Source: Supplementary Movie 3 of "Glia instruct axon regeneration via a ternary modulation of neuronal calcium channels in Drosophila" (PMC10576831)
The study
The authors cut single axons of sensory neurons in the body wall of living Drosophila larvae with a two-photon laser, then test how calcium channels and surrounding glia affect regrowth. Earlier work showed that class IV (C4da) neurons regrow a cut axon and class III (C3da, gentle-touch) neurons do not.

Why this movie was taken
It shows C3da neurons overexpressing two L-type calcium channel subunits, Ca-α1D and Ca-β, after axon injury. Calcium is reported by membrane-targeted GCaMP6, brighter when calcium rises. The display is pseudocoloured, apparently from dark blue (dim) to green-yellow (brighter); no colour key is given. Injured larvae were imaged 24 h after injury, held under a coverslip without anaesthetic, so they can move. Each time point is a thin z-stack (4 µm) focused on the cell body; about 3 s per frame, 80 frames, played at 5 frames per second. Scale bar 20 µm. The cells and injury site are not labelled in the frames.

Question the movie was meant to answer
Does the calcium signal in injured C3da neurons with these extra channel subunits change over time, and if so, how strongly and where?

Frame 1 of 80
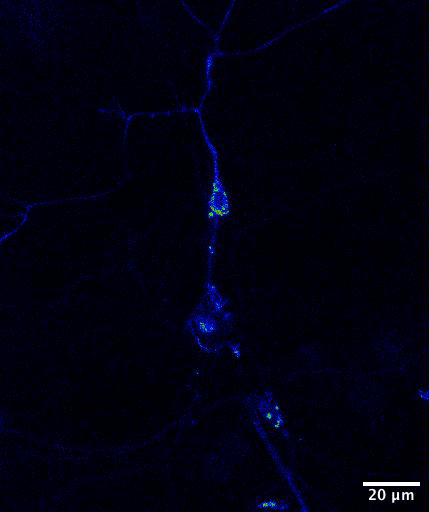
A class III touch neuron, a day after its axon was cut, shows its dendrites, soma and presumed axon through mGCaMP6, but one frame cannot say whether its calcium is low, high or falling. The soma most likely belongs to this cell: it sends a dendrite trunk away on one side, forking into long branches with a few faint short spikes, and a thin process, probably the axon, on the other. That process reaches a swollen, irregular mass about 25 µm away, which could be the injured stump or scar, or another cell with debris; without labels I can't say. Further bright-spotted bodies nearby may be other neurons or fragments.

In this neuron type, touch normally opens mechanosensitive channels in the dendrites, and in other recordings gentle touch gives only a small calcium rise compared with noxious cold [PMC9502035]. Ca-α1D forms the L-type pore and contributes to calcium transients during axon regeneration in class IV neurons [PMC11379402], while β subunits generally help channels reach the membrane and open. Overexpressing both should give each depolarization a larger calcium entry. The movie asks whether calcium now fluctuates without deliberate stimulation.

The soma is brightest at its rim and in puncta near the axon side, with a dimmer centre where the nucleus should lie. This partly reflects where the membrane reporter sits, so one frame cannot separate calcium from reporter abundance; changes over time will.

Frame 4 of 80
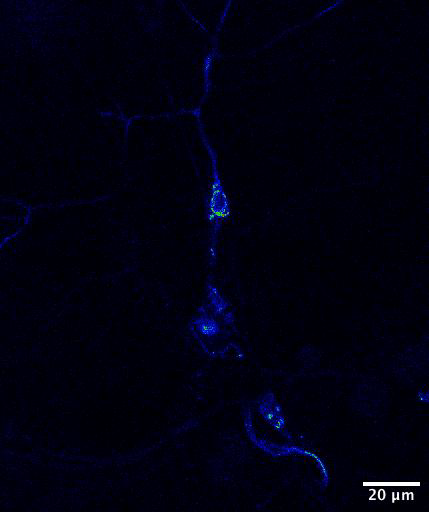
The touch neuron loses signal over the first 6 s and then begins to regain some as the larva moves. Its soma dims by about a fifth and the trunk next to it by about half while both stay in place, then the soma and outer trunk brighten slightly at the last frame. The fall could be the tail of a calcium rise that began before filming, or tissue settling into a different focal plane. Either way, mGCaMP6 is not steady here, and nothing yet separates an effect of the extra channel subunits.

The body wall also moves. Between the last two frames, a previously straight process running away from the neighbouring spotted cell buckles into an S-shape. That is too fast for growth, so the larva has probably contracted muscle beneath it and shortened the tissue. The touch neuron's soma and the mass next to its axon barely shift, so the deformation is local.

The buckled process also brightens toward its far end. Bending could open mechanosensitive channels and admit calcium, but movement may simply have brought this stretch of membrane into the thin focal stack, so I would not call it a calcium event yet. A true response should outlast the movement or spread toward a soma.

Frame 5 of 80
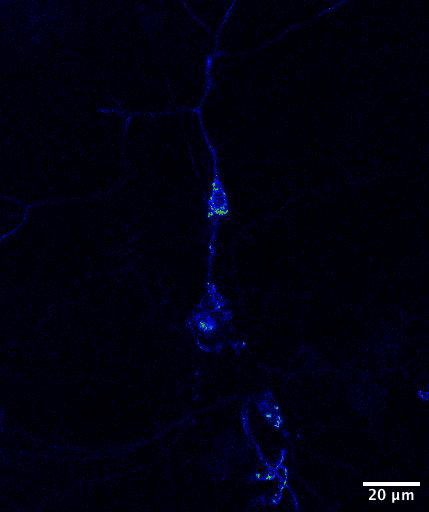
The larva's body wall is still moving, and the touch neuron keeps the small rise it gained with the contraction. Its soma and puncta stay about a tenth brighter than before the movement, and the axon process and the mass beyond it now brighten too, while the outer trunk and side branch have begun to dim. A small calcium entry that outlasts the bend in the soma would look like this, but so would a slight tilt; the soma has shifted by about 1 µm.

The strongest deformation is still around the neighbouring cell. Its S-shaped process has straightened nearby, and farther out, crossing bright-spotted strands have replaced the smooth, bright curve. Regrowth could not do this in 3 s. Muscle contraction has probably folded the process or brought other neurites into focus; because the slices of a stack are taken one after another, a moving strand could also appear more than once. The earlier brightening neither held its place nor reached a soma, which favours movement over a calcium wave, though local entry remains possible.

The link from the side branch to the more distant dendrite, already visible at the start, can be followed again, so both probably belong to this cell.

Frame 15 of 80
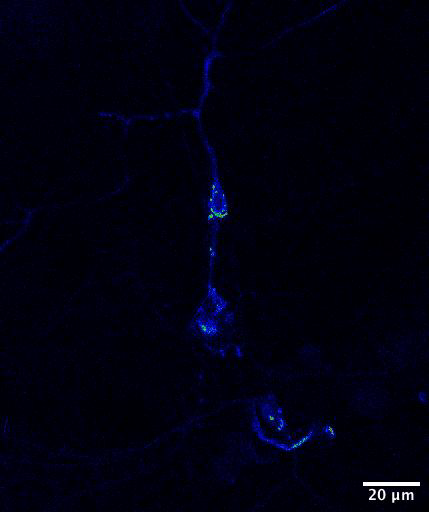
The larva contracts twice in these 30 s, and the touch neuron brightens with each contraction. The neighbouring process straightens after the last note, swings into a hook below the spotted cell about halfway through the first half of this interval, recovers within 3 to 6 s, rests for about 12 s, and then hooks again within 3 s. Such reversibility supports elastic bending and argues against growth or breakdown. Because the somata hardly move, I would revise my idea of shortened body wall: this process is probably loosely anchored and pulled or pushed by deeper muscle.

Both times the far stretch is brightest when bent. Mechanically triggered calcium entry would do this, but bending could equally bring more membrane into the thin stack, and the spotted soma changes by only a few per cent.

The touch neuron's soma rises by about a sixth at the first contraction, fades over roughly 12 s, and rises by about a quarter at the second. Its outer trunk and side branch nearly double, and the body beyond its axon rises by about a quarter. Movement-evoked calcium entry, too small to be a full spike, is a real possibility. Diffuse bodies nearby dim at the same moments, so part of the rise is probably a focus shift.

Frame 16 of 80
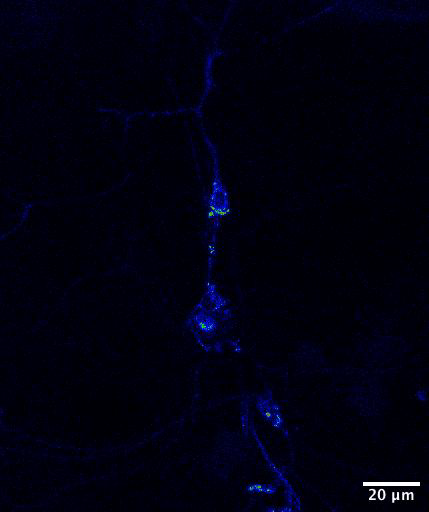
The deeper tissue releases the neighbouring process, and the touch neuron gives back only part of its brightening. Within about 3 s the hook below the spotted cell has opened into a long, gently curved strand running away from it, another fast elastic recovery rather than growth.

The strand is now mostly dim, so its brightness has again gone with the bend. Brief calcium entry could fade that quickly from GCaMP6, but so could membrane leaving the thin focal stack. A short, spotted piece lies beside the extended strand. A similar piece appeared in the same region at the previous recoil, so it is probably part of the moving strand, or another neurite, caught briefly in the stack.

The touch neuron's outer trunk and side branch lose about a fifth of their signal, but its soma stays roughly 15% above its level before the contraction, as do the axon process and the body beyond it. The soma has returned to its resting position to within about 1 µm. A calcium rise fading over several seconds would leave such a remainder, though the focal plane may also be recovering slowly, so the brightening cannot be dismissed as focus alone.

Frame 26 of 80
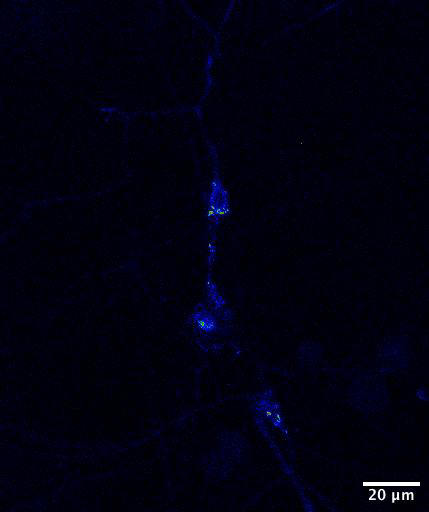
The larva is quiet for these 30 s, and the touch neuron's signal first falls and then begins to climb again without visible movement. Its soma fades by about a fifth over some 15 s after the last contraction, then regains about half of that, while its side branch rises by more than half and the outer trunk by about a quarter. The trunk close to the soma and the distant dendrite stay flat, and the spotted soma does not change. A slow calcium rise at rest could produce this, but an uneven rise along one arbor could also come from slow drift in tilt or focus.

The neighbouring strand settled straight beside the spotted cell within 3 s and stayed dim, so at rest it shows no spontaneous calcium activity. The short spotted piece vanished at the same time, as expected of a moving strand caught briefly in the stack.

The puncta in both somata have held their places since the start, through movement and rest. GCaMP6 transients fade within seconds to tens of seconds, so these are probably reporter-rich membrane, perhaps secretory or endosomal compartments, though steady local calcium remains possible.

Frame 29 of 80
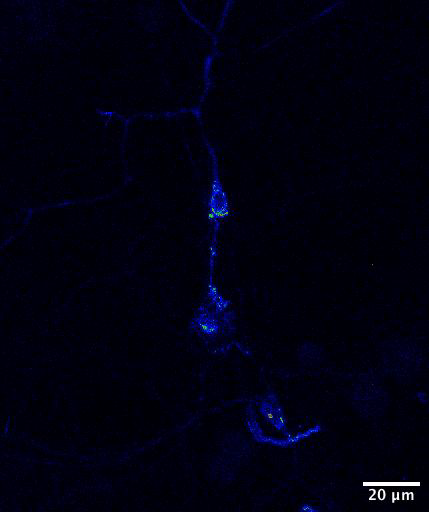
The larva moves again, and the touch neuron brightens through its whole cell. The loosely anchored strand beside the neighbouring cell swings into a hook within about 3 s, after roughly 6 s of rest. This is its fourth clear bend, and again it is brighter along the curve. The spotted soma it wraps around does not brighten with it, so any calcium entry in the strand stays local; more membrane in focus remains an equally good reading.

The touch neuron's soma rises by about a quarter, puncta included, and its near trunk and side branch by almost half; the body beyond its axon rises by about a fifth. The outer dendrites had already begun to brighten 3 s earlier, when the soma slid sideways by about 1 µm and the strand had not yet bent. A calcium entry evoked by stretch, adding to the slow climb during rest, would fit a rise shared by soma and dendrites. Fine branches, including the link to the distant dendrite, sharpen at the same time, so movement has also pressed part of the arbor into the focal plane. If the signal outlasts the bend, calcium becomes likelier.

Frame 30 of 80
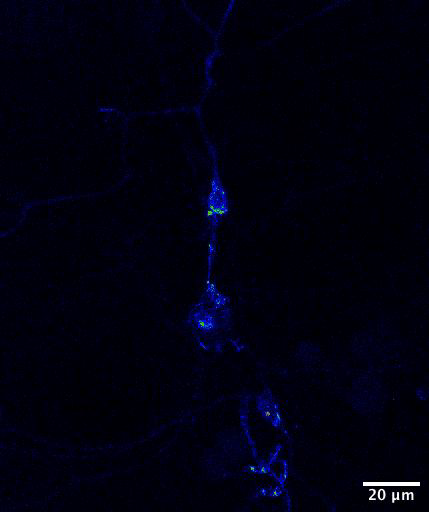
The touch neuron keeps its higher soma signal for at least 3 s after the strand starts to recoil, although its dendrites begin to dim. The soma, with the axon-side puncta forming a more continuous band, stays about a quarter above its level before the contraction, and the axon process and the body beyond it remain as bright or slightly brighter. The side branch and its link to the distant dendrite dim most; the trunk near the soma dims less. Calcium that clears faster from thin dendrites than from the soma would give this order, but so would a focal plane recovering unevenly, so the test I set is only partly met. The trunk is slightly kinked below its fork, so the movement probably compresses this neuron's dendrites as well.

The strand now runs away from the spotted cell and ends in crossing, bright-spotted pieces, much like those seen early in the movie after the first bend. Their return in similar form makes new growth or fragmentation unlikely. The strand was probably caught in several positions while the stack was taken, or it has branches that recoil brings into focus.

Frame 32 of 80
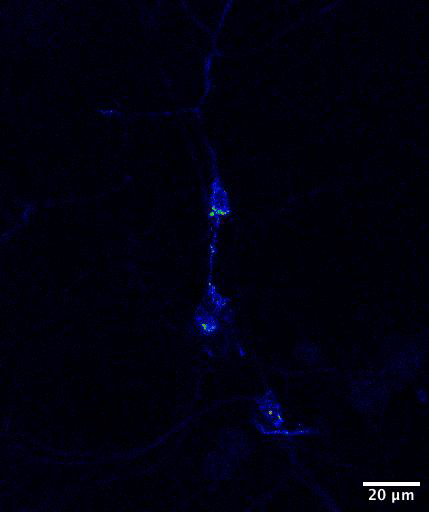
The larva bends the neighbouring strand a fifth time, and the touch neuron adds no new rise but stays above its resting signal. Over about 6 s the strand first recoils into a straight, dim process, without its crossing, bright-spotted pieces, then folds sharply just beneath the spotted soma and brightens along the fold. The faint thin neurites that still fork beyond the fold were there while the strand lay straight, so they are separate, fixed branches and not a second image of the strand. Brief stretch-evoked calcium entry in the strand remains possible, but the spotted soma again does not follow.

The touch neuron's soma has lost about a tenth of its peak and remains some 10% above its level before these contractions, keeping the band of axon-side puncta. The trunk loses its kink, consistent with passing compression. The link to the distant dendrite fades almost completely although the strand is bent again. Bending therefore does not reliably brighten every part of this arbor: an evoked calcium entry may vary from one contraction to the next, or changing focus may decide which branches are seen.

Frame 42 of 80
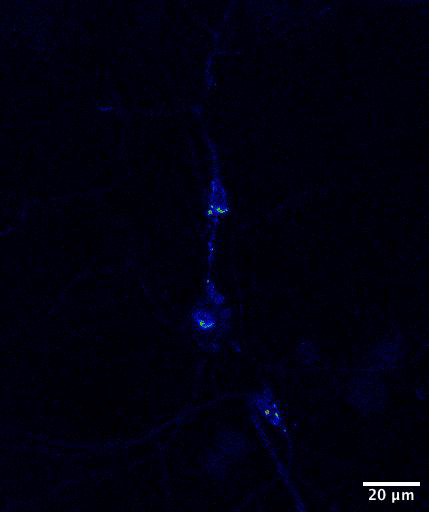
The larva makes one more fold and then lies still, while the touch neuron fades to a steady resting signal. The neighbouring strand is folded around the spotted soma again at the start, recoils within about 3 s and then stays straight and dim. A bright pair of spots near its far end appears only briefly at the recoil, so it was probably a moving structure caught in the stack.

The touch neuron's soma, puncta included, loses roughly a fifth of its signal over about 12 s and then stays flat; its outer trunk and side branch fade with it. The curved process and diffuse bodies regain their resting look within about 6 s, a little sooner. A calcium rise decaying after repeated contractions would end this way, and slow focus recovery may contribute. Once settled, the soma shows no spontaneous rise.

At rest, the strand passes alongside the spotted soma to meet the long curved process, while a thinner neurite leaves the soma's tapered tip. The strand may therefore be a nerve or another cell's neurite, which would weaken my earlier use of this soma's silence as evidence against calcium entry in the strand.

Beyond the touch neuron's axon, part of the mass now resembles a rounded soma with clustered puncta, making another neuron likelier than scar there.

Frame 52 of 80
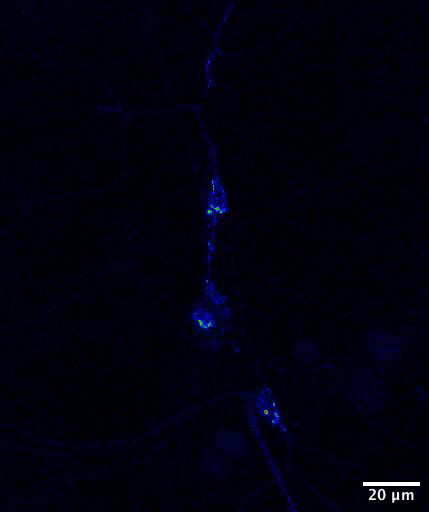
The larva rests for about 15 s, then makes one quick movement, and the touch neuron gives one of its clearest brief rises in soma signal. The neighbouring strand first brightens while still straight, lying nearer the spotted soma's tapered tip. About 3 s later it folds into a hook around that soma, and within another 6 s it is straight and dim again. Brightness therefore does not require a bend, as my earlier notes implied. Muscle probably pulled the strand taut and into the focal stack before slack let it fold, though tension could also open mechanosensitive channels.

The touch neuron's trunk, outer fork and side branch brighten first, by up to about twofold. Its soma follows at the fold, peaking about a third above rest, while the spotted soma rises by only about 5%. Within 6 s the soma is back within a tenth of its resting level. The order, dendrites before soma, would suit calcium entering where the arbor is stretched. Diffuse bodies nearby dim by about a quarter meanwhile, so focus has shifted too, and I cannot say how much of the rise is calcium. The persistent soma puncta again look like reporter-rich membrane.

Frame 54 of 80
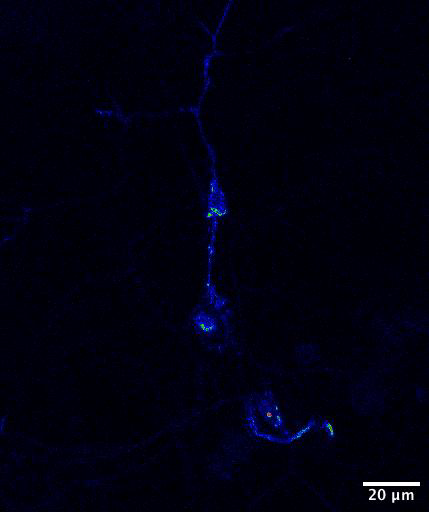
The larva contracts again, and the touch neuron's dendrites brighten about 3 s before the strand beside the neighbouring cell visibly bends. The outer trunk and side branch rise by about half or more and the soma by about 15%, as the soma slides by less than 1 µm; the axon process follows with the bend. The strand then goes from straight to hooked within about 3 s, brightest toward its far end, where one piece looks detached. Given earlier recoveries, this is probably one moving strand sampled in separate slices, not a break.

An early phase of the contraction may already stretch the arbor and admit some calcium. The soma puncta merge into a band, and the long curved process and some diffuse bodies dim at the bend, so tilt or focus shift contributes and may explain much of it.

In the spotted soma, one punctum about 1.5 µm wide had a hollow, ring-like outline at rest, as expected if the reporter coats a vesicle, perhaps an endosome. It now looks filled and brighter while the surrounding soma does not, which argues against a cell-wide calcium response in that cell.

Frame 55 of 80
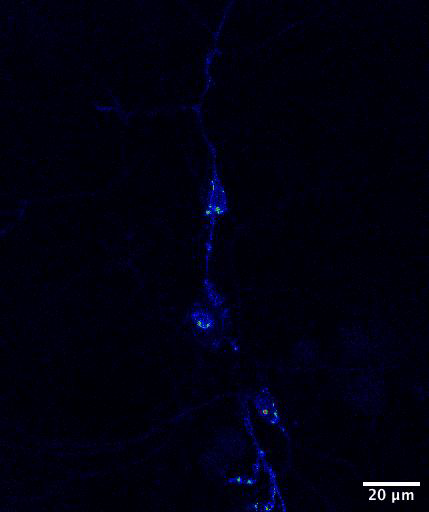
The larva releases the pull on the strand within about 3 s, and the touch neuron's soma keeps most of its small rise while its dendrites dim. The hook opens into a process running away from the spotted soma, dimmer near that cell. Farther out it splits into two limbs flanked by short, bright-spotted pieces. This is the third recoil to give such a pattern, and the strand has looked single at rest, so these are probably one moving strand sampled at several positions, though real branches are not excluded. The bright end piece has left its place beside the hook, which also fits movement better than a break.

The touch neuron's outer trunk and side branch lose about a quarter of their signal, but its soma remains roughly a tenth above its level before the contraction. The band at its axon side separates back into discrete puncta, while its distant side-branch link and the long curved process become clearer. Changes in opposite directions mean that focus is shifting; a small calcium rise fading more slowly in the soma could lie beneath it. The spotted soma keeps its large punctum without brightening overall, so even if stretch lets calcium into the strand, there is no sign of spread to that cell.

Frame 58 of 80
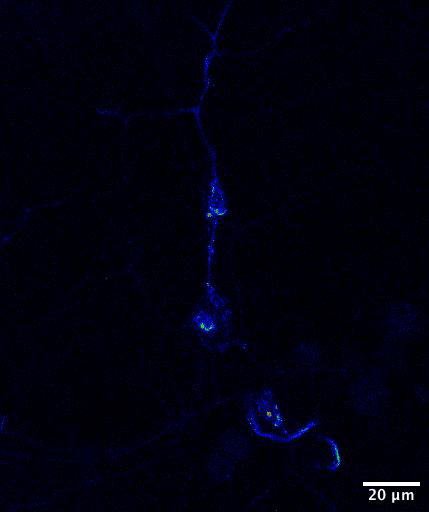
The larva rests for about 6 s and then contracts again, while the touch neuron shows no clear calcium response. The strand beside the spotted cell first settles into one straight, dim process and loses its paired limbs and flanking bright pieces. That supports a single strand sampled at several positions rather than real branches. Within the next 3 s it swings into a wide hook beneath that soma and brightens, most of all in a curved piece that looks separate. This is probably a farther stretch of the same strand, with the part between outside the stack. Local stretch-evoked calcium entry is still possible there, but the spotted soma again does not brighten with it.

The touch neuron's outer fork becomes clearer with the movement, while its side-branch link to the distant dendrite fades and its soma puncta barely change. A calcium rise shared across the arbor should not dim one part as another brightens, so tilt or focus shift remains the better explanation.

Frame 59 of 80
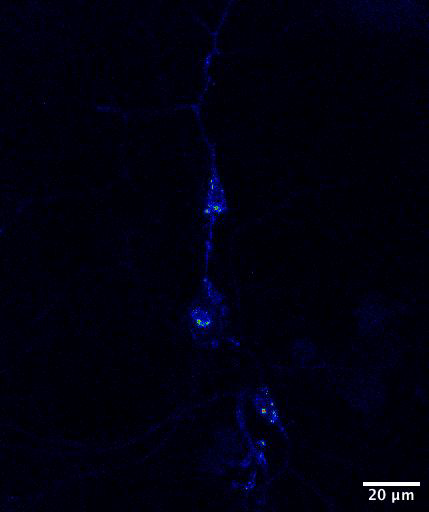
The larva releases the strand again within about 3 s, and the touch neuron still shows no lasting calcium rise. The wide hook has become a dim process running away beside the spotted cell, breaking up farther out into short limbs and bright-spotted pieces. This is the fourth recoil to give that pattern, and each earlier one settled back into a single strand, so sampling during movement remains likelier than branching or breakage.

The strand now joins the long curved process near the spotted soma, while a separate thin neurite leaves that soma's tapered tip. This strengthens the view that the strand belongs to a nerve or another cell, so the soma's silence says little about calcium entry in the strand.

The touch neuron's trunk and outer fork dim and its distant dendrite nearly disappears, while its soma, shifted 1 to 2 µm, keeps its axon-side puncta. As the long curved process becomes clearer meanwhile, changing focus explains this better than falling calcium.

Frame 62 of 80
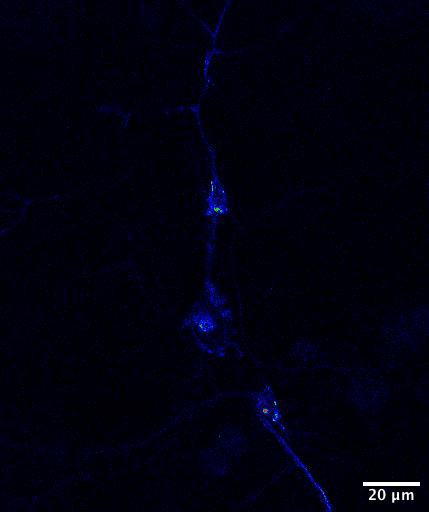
The larva rests for about 6 s and then pulls on the neighbouring strand again, with no clear calcium rise in the touch neuron. The strand first settles into one dim process without limbs or bright pieces, so for the fourth time those prove transient, as expected of one strand sampled while moving. Within the next 3 s its far part swings roughly 15 µm sideways and it becomes straight and brighter, lying close to the spotted soma's tapered tip. This repeats the earlier taut, bright phase that came before a fold, so muscle probably tightens the strand before slack bends it. Tension could admit calcium locally, but the pull could equally bring membrane into focus.

The touch neuron's trunk and outer fork brighten slightly, while the middle of its side branch stays faint and its axon process blurs. In the cell beyond, soma puncta dim as a curved string of spots along its edge sharpens. These opposite changes fit tilt better than shared calcium entry.

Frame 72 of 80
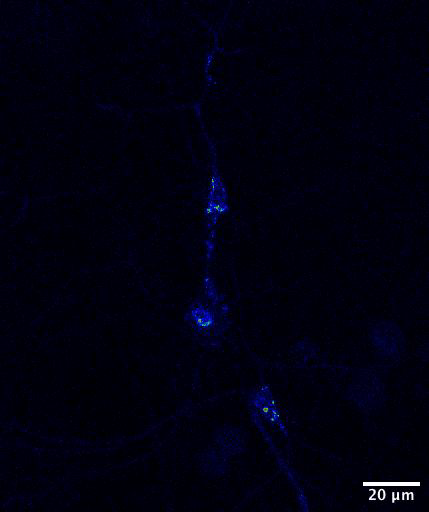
The larva folds the strand once more, then relaxes and rests for about 24 s, and the touch neuron settles without a clear spontaneous calcium rise. The taut strand becomes a hook around the spotted soma at the start, recoils within about 3 s with a brief bright piece at its far end, and then stays straight and dim. This is the same order, taut then folded, as in an earlier contraction, and its brightness again lasts only as long as the pull.

After the fold the touch neuron's soma loses about a sixth of its signal over some 12 s, and then regains roughly a tenth while the larva is still. That late change is small enough to be focus drift. Its trunk and outer fork dim as well, while the curved string beside the cell beyond blurs and round bodies nearby reappear, which fits a return to the resting focal plane. The axon process, blurred during the pull, now resolves into a row of small beads that persist through the rest. They could be vesicles or swellings of the injured axon, but their sudden appearance with relaxation makes new beading unlikely.

In the spotted soma, the large punctum looked filled during the pull and gradually regains its hollow ring, supporting a reporter-coated vesicle cut at different depths, though a small local calcium change remains possible.

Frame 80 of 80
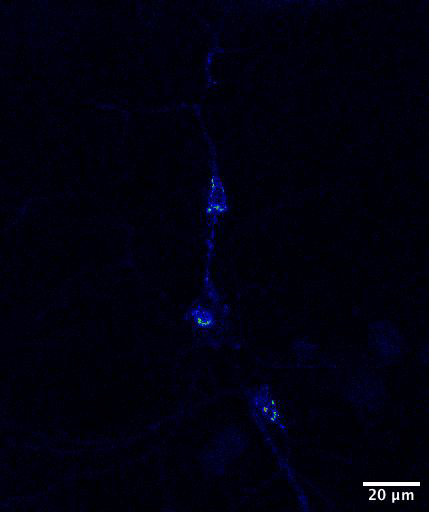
The larva stays still for these last 24 s or so, and the touch neuron shows no clear spontaneous calcium rise. Its soma stays within about 5% of one level with the same rim and axon-side puncta, the cell beyond its axon keeps its cluster, and the strand by the spotted soma remains straight and dim. The outer trunk brightens and fades slightly without the soma following.

The axon process gradually looks thinner and more continuous, with fewer distinct beads. A slow focus drift would explain this, so the beading I described was at least partly an effect of which slice was sampled. The spotted soma's hollow punctum also loses its clear ring without that cell brightening.

Over about 4 min, this neuron gives no large, cell-wide calcium spike. It does brighten with many of the larva's contractions, by up to about a third in the soma and up to about twofold in the dendrites, then fades over several seconds. These could be small, subthreshold calcium entries that depend on stretch or depolarization, on top of focus shifts. A calcium-insensitive marker in the same cell, and uninjured and non-overexpressing controls, would be needed to tell how much is calcium and what the extra subunits add.

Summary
In a class III touch neuron, stretch normally depolarizes the dendrites and voltage-gated channels can then admit calcium; extra Ca-α1D and Ca-β should enlarge that entry. Over about 4 min, the presumed touch neuron showed no large spike, but its mGCaMP6 signal was not steady. It was brightest at the start and lost about a fifth of its soma signal in 6 s. The larva then moved repeatedly. A loosely anchored strand beside a neighbouring soma bent or tightened at about 9, 24, 42, 84, 93–96, 144–147, 159, 171 and 183–186 s and recovered within seconds, so muscle probably displaced it elastically. The touch neuron brightened with most of these contractions: its soma by about 10% on average and up to about a third (147 s), its outer dendrites by nearly half on average and up to about twofold. The soma faded over roughly 6 to 15 s. Between about 63 and 81 s, soma and side branch also climbed slowly before any visible movement. The spotted soma changed by only a few per cent, while other structures dimmed during contractions, so focus shifts contribute. During rest at about 105–135 s and in the final 24 s or so, the soma stayed nearly flat.

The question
The signal does change over time: small, brief, cell-wide rises, strongest in proportion in the dendrites, mostly tied to the larva's contractions. They are far smaller than the transients in the companion movie of injured class IV neurons, where the soma rises more than twofold and decays over about 20 to 30 s. The authors' caption calls the changes in this movie subthreshold transients, which fits their size. However, the companion movie of class III neurons that is captioned as showing no transients also brightens when that larva moves: the soma by roughly a fifth on average and the side branch by half. By brightness alone, these two movies do not show what the extra subunits add. Without a second, calcium-insensitive marker I cannot divide the rises between calcium and focus.

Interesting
First, the dendrites brighten up to 3 s before the strand bends (about 144 and 156 s) and the soma can hold its signal after the dendrites start to dim (about 84–87 s). Calcium entering a stretched arbor and clearing more slowly from the soma would do this, as would uneven focus. My confidence in calcium is moderate for the soma, low for fine branches. Controlled stretch with a calcium-insensitive membrane marker, with and without mechanosensitive channels or the extra subunits, would test it.

Second, reporter-rich puncta persist in three somata, gathered at the axon side of the touch neuron; one in the spotted soma is sometimes ring-shaped. They could be Golgi or endosomes, or membrane accumulating from overexpression. I am fairly sure they are not brief calcium transients, but unsure of their identity. Organelle markers and uninjured controls would help.

Third, a bright spot in the touch neuron's presumed axon remains about 12 µm from the soma in frames 1, 16, 42 and 58, and probably 80. It could be stalled cargo or a swelling left by injury. My confidence is moderate that it is stationary, low that injury caused it. Single-plane imaging of transport markers in cut and uncut axons would distinguish these.

